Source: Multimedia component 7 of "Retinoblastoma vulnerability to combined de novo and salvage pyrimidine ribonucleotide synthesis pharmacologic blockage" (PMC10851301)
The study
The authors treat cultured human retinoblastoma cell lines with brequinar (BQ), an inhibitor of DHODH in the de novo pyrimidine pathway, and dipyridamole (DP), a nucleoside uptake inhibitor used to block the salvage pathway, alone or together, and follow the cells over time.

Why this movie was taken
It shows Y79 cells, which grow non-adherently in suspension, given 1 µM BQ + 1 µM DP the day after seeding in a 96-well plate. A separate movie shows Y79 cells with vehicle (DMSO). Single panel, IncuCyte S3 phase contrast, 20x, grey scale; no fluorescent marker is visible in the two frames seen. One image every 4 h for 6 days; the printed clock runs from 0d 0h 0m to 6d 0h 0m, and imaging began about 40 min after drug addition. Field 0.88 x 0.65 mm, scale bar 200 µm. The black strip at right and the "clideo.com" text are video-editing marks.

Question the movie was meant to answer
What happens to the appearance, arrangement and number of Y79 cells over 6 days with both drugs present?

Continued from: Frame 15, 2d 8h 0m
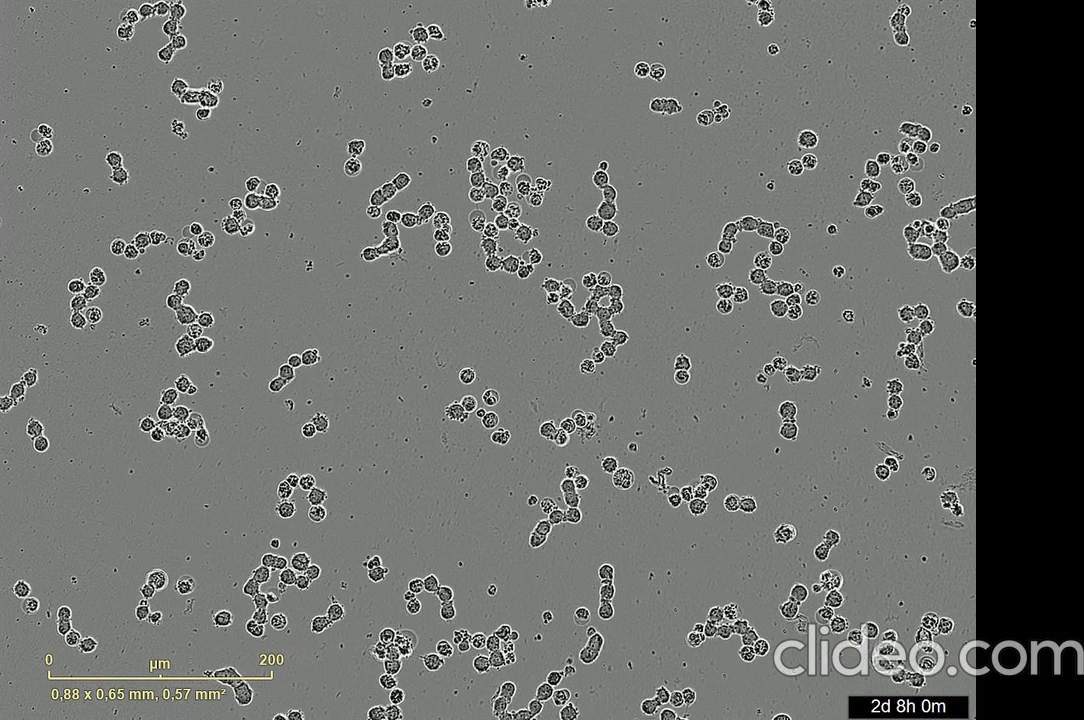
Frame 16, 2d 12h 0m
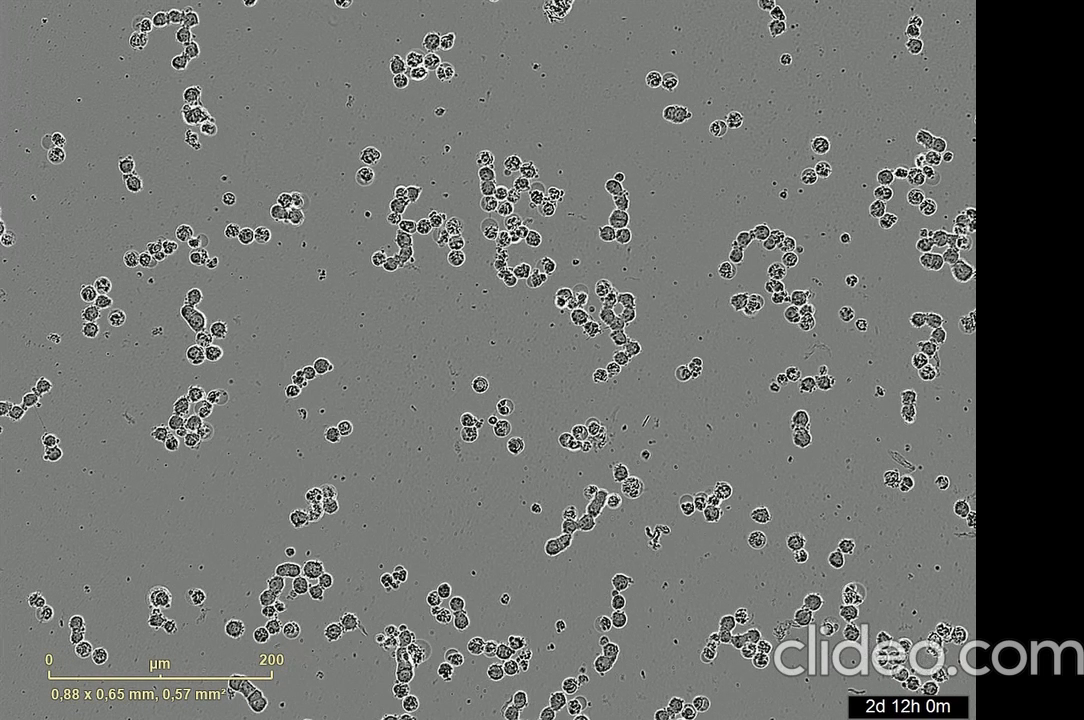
The Y79 cells are still rounding up and loosening their contacts, and a few more are moving from blebbing to ballooning. In one isolated doublet, one cell has become small rounded bodies while its partner has turned into a clear-rimmed sphere with a crescent of contents, consistent with apoptosis followed by membrane failure. The large sphere near the lower right keeps its pale, lifted membrane over condensed, off-centre contents, so recovery there looks unlikely.

The enlarged granular sphere has now stayed round for 12 h with coarse clumps inside and no sign of cleavage. That further weakens ordinary mitosis, though arrest cannot be excluded without a DNA marker.

Surviving cells still adhere: the opened arch has drawn into a compact group and a few smooth, flattened pairs persist, while another group has split in two.

The population has not expanded since about 2d. Nucleotide shortage could be both stalling replication after the early divisions and triggering death, but this movie cannot separate that from other drug effects or culture stress.

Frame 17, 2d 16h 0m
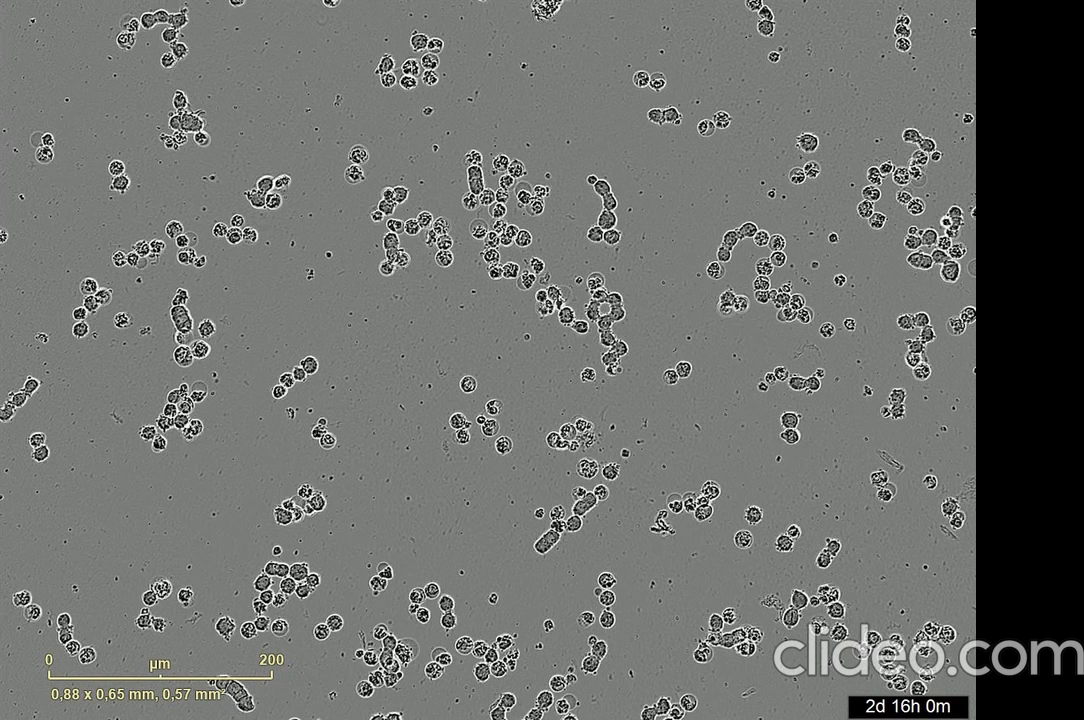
The Y79 cells continue to die one by one, while neighbours that still hold together keep their adhesive contacts. An isolated doublet shows how fast this can go: both cells were round and intact 4 h ago, but one is now a clear-rimmed sphere with condensed contents and its partner has shrunk to small dark bodies. This fits apoptosis followed by loss of membrane integrity. A granular cell capping the small ring near the field centre has also gained a pale, lifted rim, and an older balloon nearby is now fainter, probably an emptying membrane.

The ring itself stays closed, and two cells in the adjacent chain have compacted into a smooth pair, so some cells still control cortical tension. Neighbours sharing the same medium thus differ in fate, perhaps because of cell-cycle stage or remaining nucleotide reserves.

The enlarged sphere is uncleaved after 16 h, and the population has not expanded since about 2d. Stalled replication remains a plausible but untested cause.

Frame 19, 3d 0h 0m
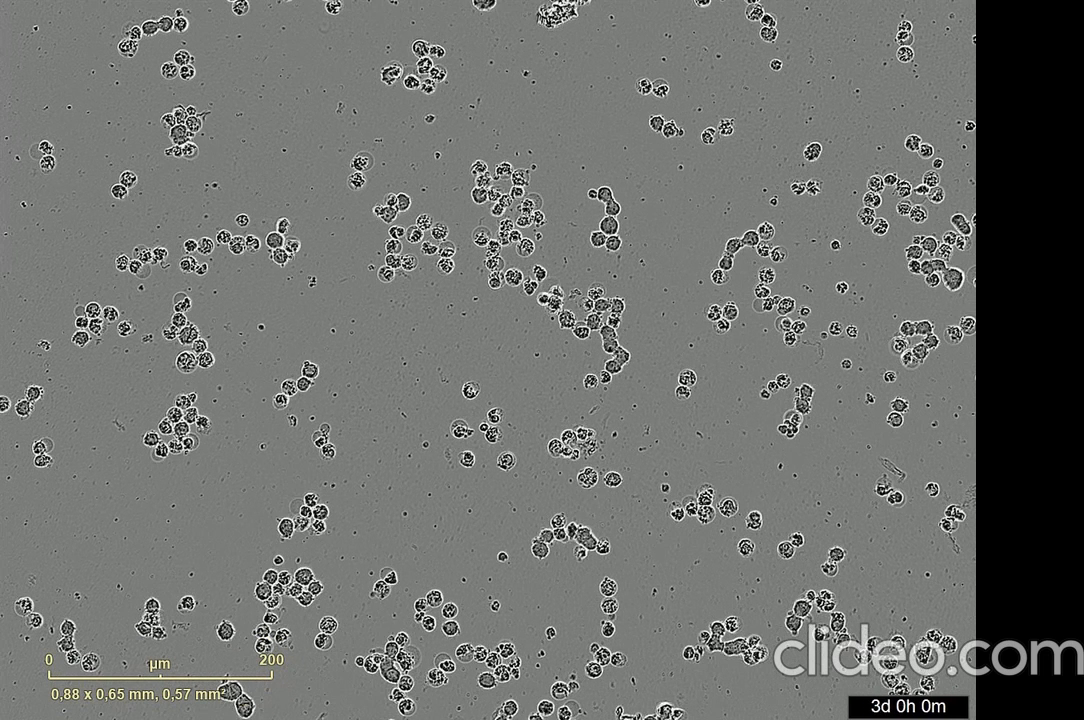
The Y79 cells are giving up more of their tight contacts, and ballooning is spreading to pairs that still looked intact 8 h ago. The small ring near the centre narrowed and then came apart into rounder, knobbly cells, although the chain below it keeps flat, smooth contacts. Two elongated, compacted columns have also resolved into blebbed spheres. Falling adhesion or rising cortical contraction could cause this, perhaps as cells enter apoptosis.

One isolated, round doublet first overlapped, then apparently joined a neighbouring chain, where a clear-rimmed body now sits over small dark ones. This fits blebbing followed by membrane failure within about 8 h. Adhesion is still not lost everywhere, since two groups have linked into one long chain.

The enlarged sphere has become indented but remains uncleaved after about 24 h, too long for normal mitosis. At 72 h the population is no larger than it was at 48 h, after its early rise. A full day without expansion strengthens the case for stalled proliferation, consistent with pyrimidine shortage, but not its cause.

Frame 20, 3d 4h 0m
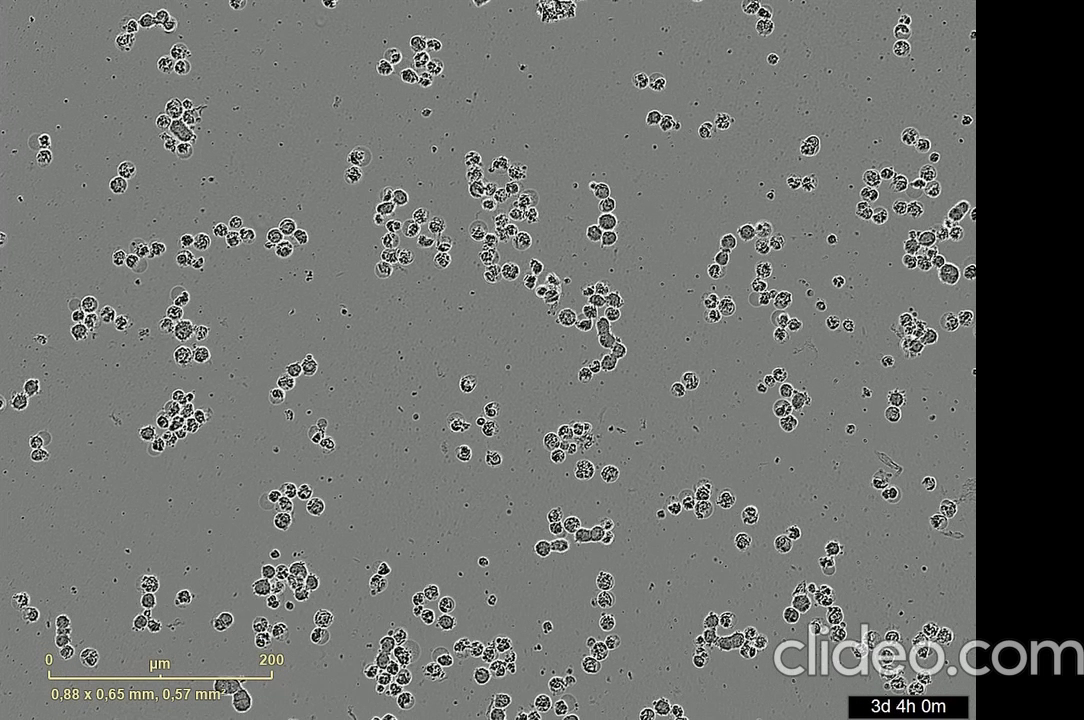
The Y79 cells are mostly holding the state they had reached, with slow, cell-by-cell failure alongside pockets of working adhesion. Most balloons and knobbly cells are unchanged over 4 h, so these forms now look long-lived rather than the brief rounding seen on day one.

A few cells move further. The last cell of an isolated four-cell chain has gained a clear crescent beside condensed contents, probably early membrane lifting. Below the central clearing, a single clear-rimmed cell has become smaller and lost most of its rim, consistent with a ballooned membrane collapsing around the remains. A ring near the right edge that had smooth contacts is now a tight, blebbed mass, although blebbing has reversed before.

Other cells still control their cortex: the central chain keeps its flat contacts, and a nearby cluster has drawn out into smooth pairs. The population has not expanded since about 2d, consistent with proliferation stalled after the first divisions; pyrimidine shortage remains the probable but untested reason.

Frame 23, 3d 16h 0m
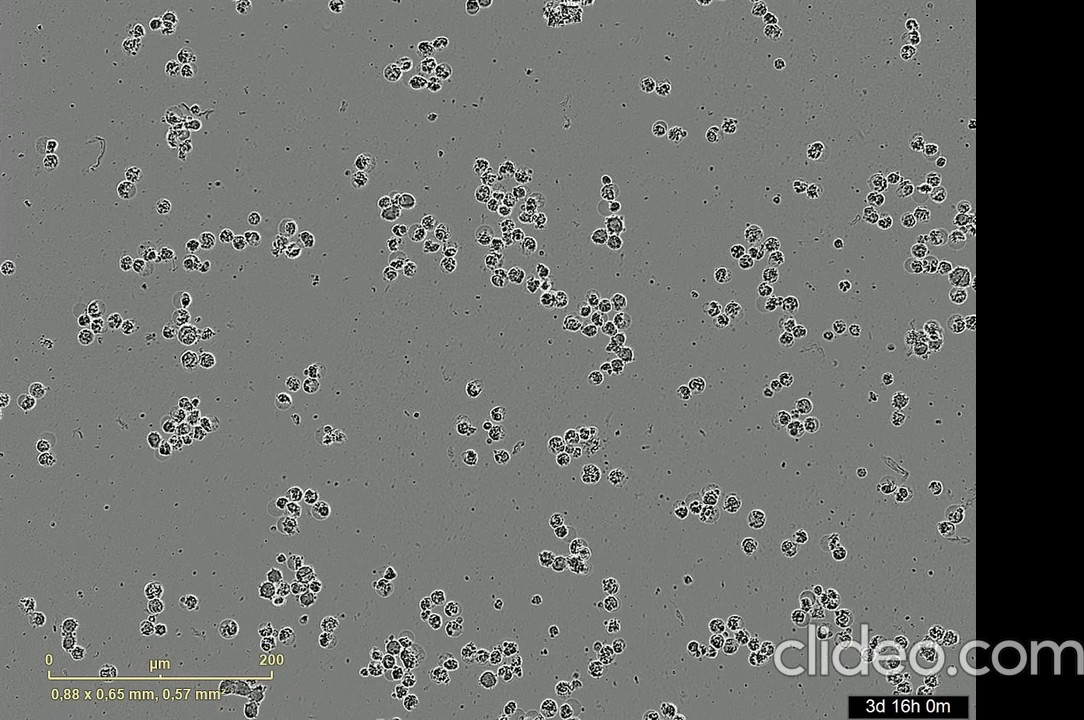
The last smooth, compacted Y79 groups are now rounding up, so few of the holdouts that kept flat contacts remain. They gave way at different times. An elongated pair in the upper-left cluster was lost within 4 h, the short smooth chain below the field centre folded into knobbly spheres within about 8 h, and the central chain separated into beads by 12 h. Staggered failure suggests cells cross a threshold individually, perhaps as nucleotide reserves run out. Weakened adhesion or raised cortical tension would look alike.

Rounding is not always final: the blebbed mass near the right edge resolved into distinct, smoother cells, then blebbed again, so some cells there probably still regulate their cortex. Most balloons merely persist, while the four-cell chain has broken and its end cell keeps its clear crescent, supporting lasting membrane damage.

The population has not expanded since about 2d. Proliferation stalled after an early round of division, with gradual death, fits pyrimidine shortage, but the cause remains untested here.

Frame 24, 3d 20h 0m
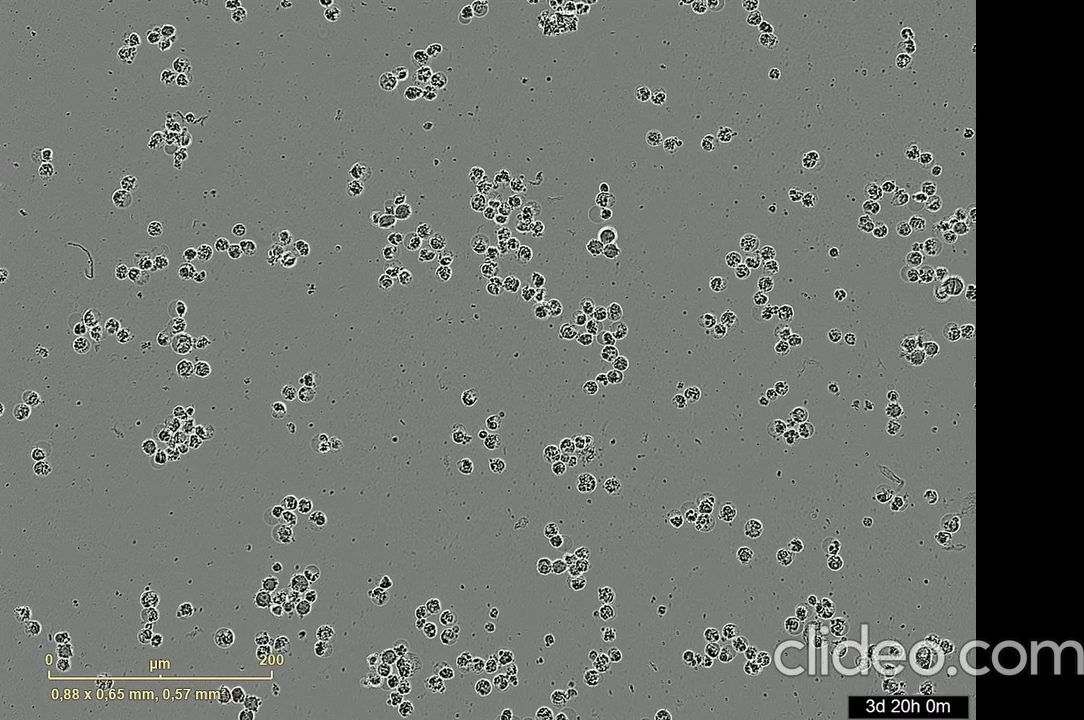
The Y79 cells are still failing one at a time, mainly through membrane lifting in cells that had already rounded and turned knobbly. In the winding central assembly, a cell that was still smooth and evenly grey 4 h ago can no longer be found, and the arm it sat in is now coarse, clumped spheres. A neighbour there has gained a clear crescent, and pale rims in two clusters to the right have widened. Water entering through a leaky membrane would probably produce this after apoptosis. One older balloon has faded, probably as it collapsed.

One cell behaves differently: in a small trio right of the central assembly, a large, rough-edged cell has become a smooth, bright-rimmed sphere, while its two partners are grey with little internal clumping. Recovery from blebbing, mitotic rounding or early swelling could each explain that, so a few cells may still control their cortex.

The population has not expanded since about 2d, still consistent with pyrimidine-limited proliferation, though the cause is untested here.

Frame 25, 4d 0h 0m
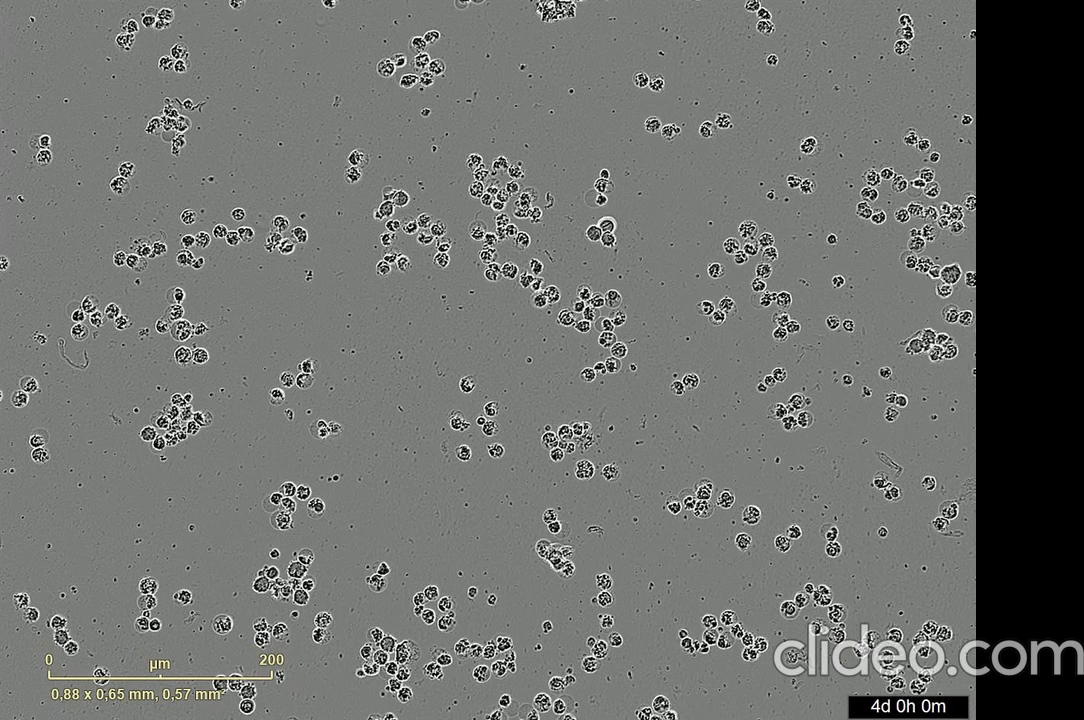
Most Y79 cells have settled into the blebbed, rounded state, and a few are still moving from it toward membrane failure. In the cluster left of the lower centre, a knobbly cell that had no halo 4 h ago now has a clear, lifted rim over condensed contents. The five- or six-cell group below the centre has folded into an overlapping mass, with pale rims now around several bodies. Loss of membrane integrity after apoptosis probably explains both, although tilting could contribute in the folded group. Near the right edge, a large, smooth sphere has become coarse and granular.

The bright-rimmed sphere in the trio now has a dark band across its middle. An edge-on metaphase plate would look like this, but a similar line already crossed the same cell at 2d 12h and 3d 8h, while it was grey and not refractile. A mark that comes and goes over 36 h without cleavage is more likely a fold, a lobed nucleus or a vacuole edge than mitosis, though a DNA marker would be needed to decide.

The population has not expanded since about 2d, so any remaining division is too rare to matter, consistent with pyrimidine limitation.

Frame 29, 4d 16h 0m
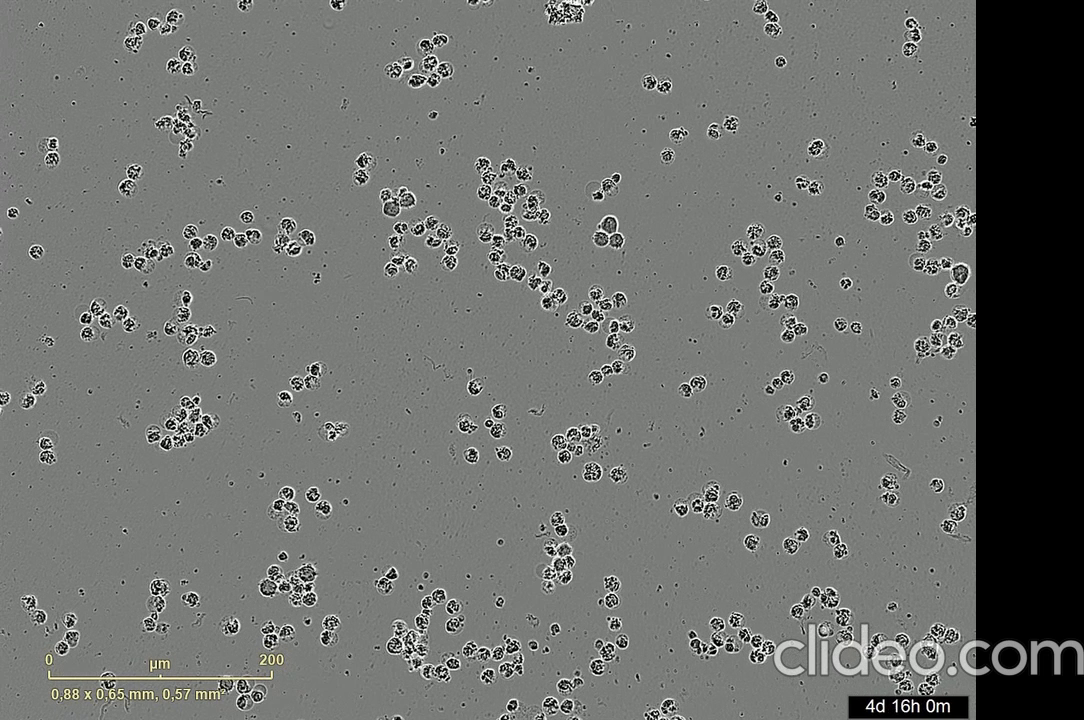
The Y79 population has largely stopped remodelling, while a small minority of cells still change shape. Most knobbly cells and balloons kept nearly the same form and neighbours for 16 h, as expected if they are dead or dying and no longer driving cortical contraction.

The banded sphere in the trio did not divide: its band faded and returned, its bright rim faded, and it is now a large, smooth, evenly grey cell pressed against the same two partners. Recovery from rounding fits, and exit from mitosis without cleavage is possible but unproven. Two cells in a cluster left of the central assembly are also smooth and grey, and the coarse sphere near the right edge has smoothed again. These survivors probably retain enough nucleotide to maintain themselves, or are arrested in a more tolerant state.

Below the centre, the folded group opened into separate cells within 4 h, confirming that tilting contributed there. The population has not expanded since about 2d, consistent with pyrimidine-limited proliferation, though other drug effects remain possible.

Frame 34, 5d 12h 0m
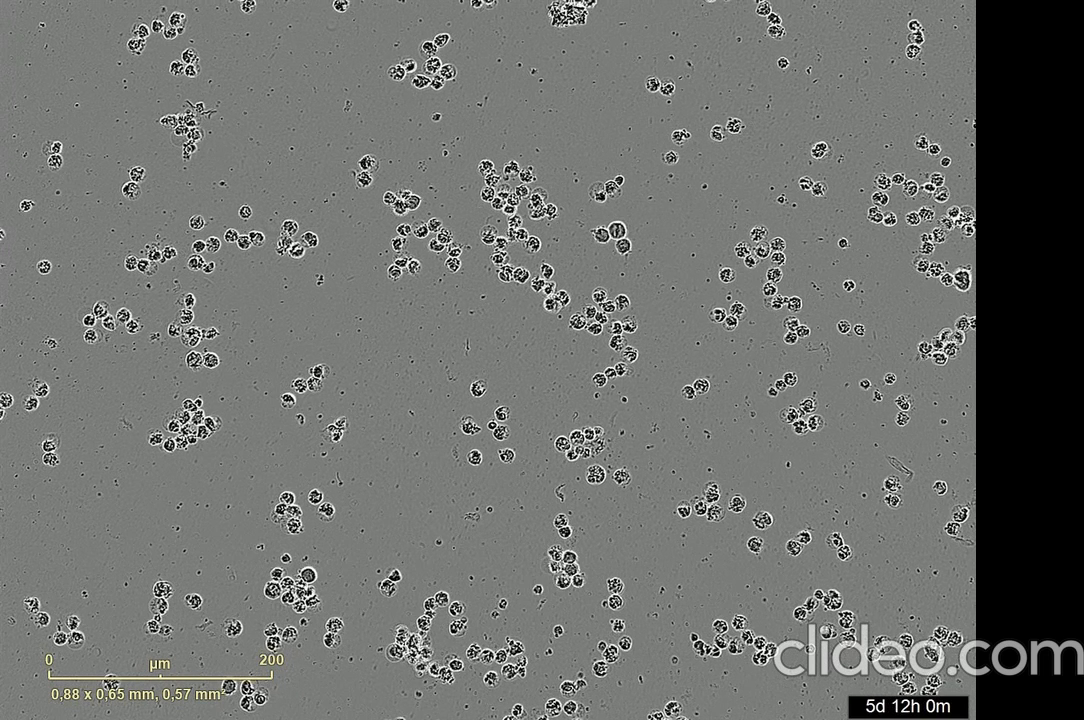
Several of the remaining smooth Y79 cells have roughened, while the blebbed majority stays almost still, as expected if most are dead or no longer driving their cortex. Near the right edge, the large sphere smoothed out and held that form until about 5d 4h, then became a dark, indented, knobbly body within 8 h. Of the two smooth cells left of the central assembly, one shrank to a dark lump, smoothed briefly at 5d 4h and is coarse again, while its neighbour stays grey. Two members of the trio are rougher as well. Such back-and-forth argues for cells still blebbing and recovering rather than for a single terminal step, so their stress tolerance is fluctuating but not clearly lost.

The trio's remaining large cell is again a bright-rimmed sphere with a dark band but shows no cleavage. A fold or vacuole edge is therefore at least as likely as mitosis. In the cluster left of the scale-bar end, one rough cell has become a smooth, clear-rimmed sphere, by recovery or by swelling.

The population has not expanded since about 2d, consistent with sustained pyrimidine limitation, though its cause is untested here.

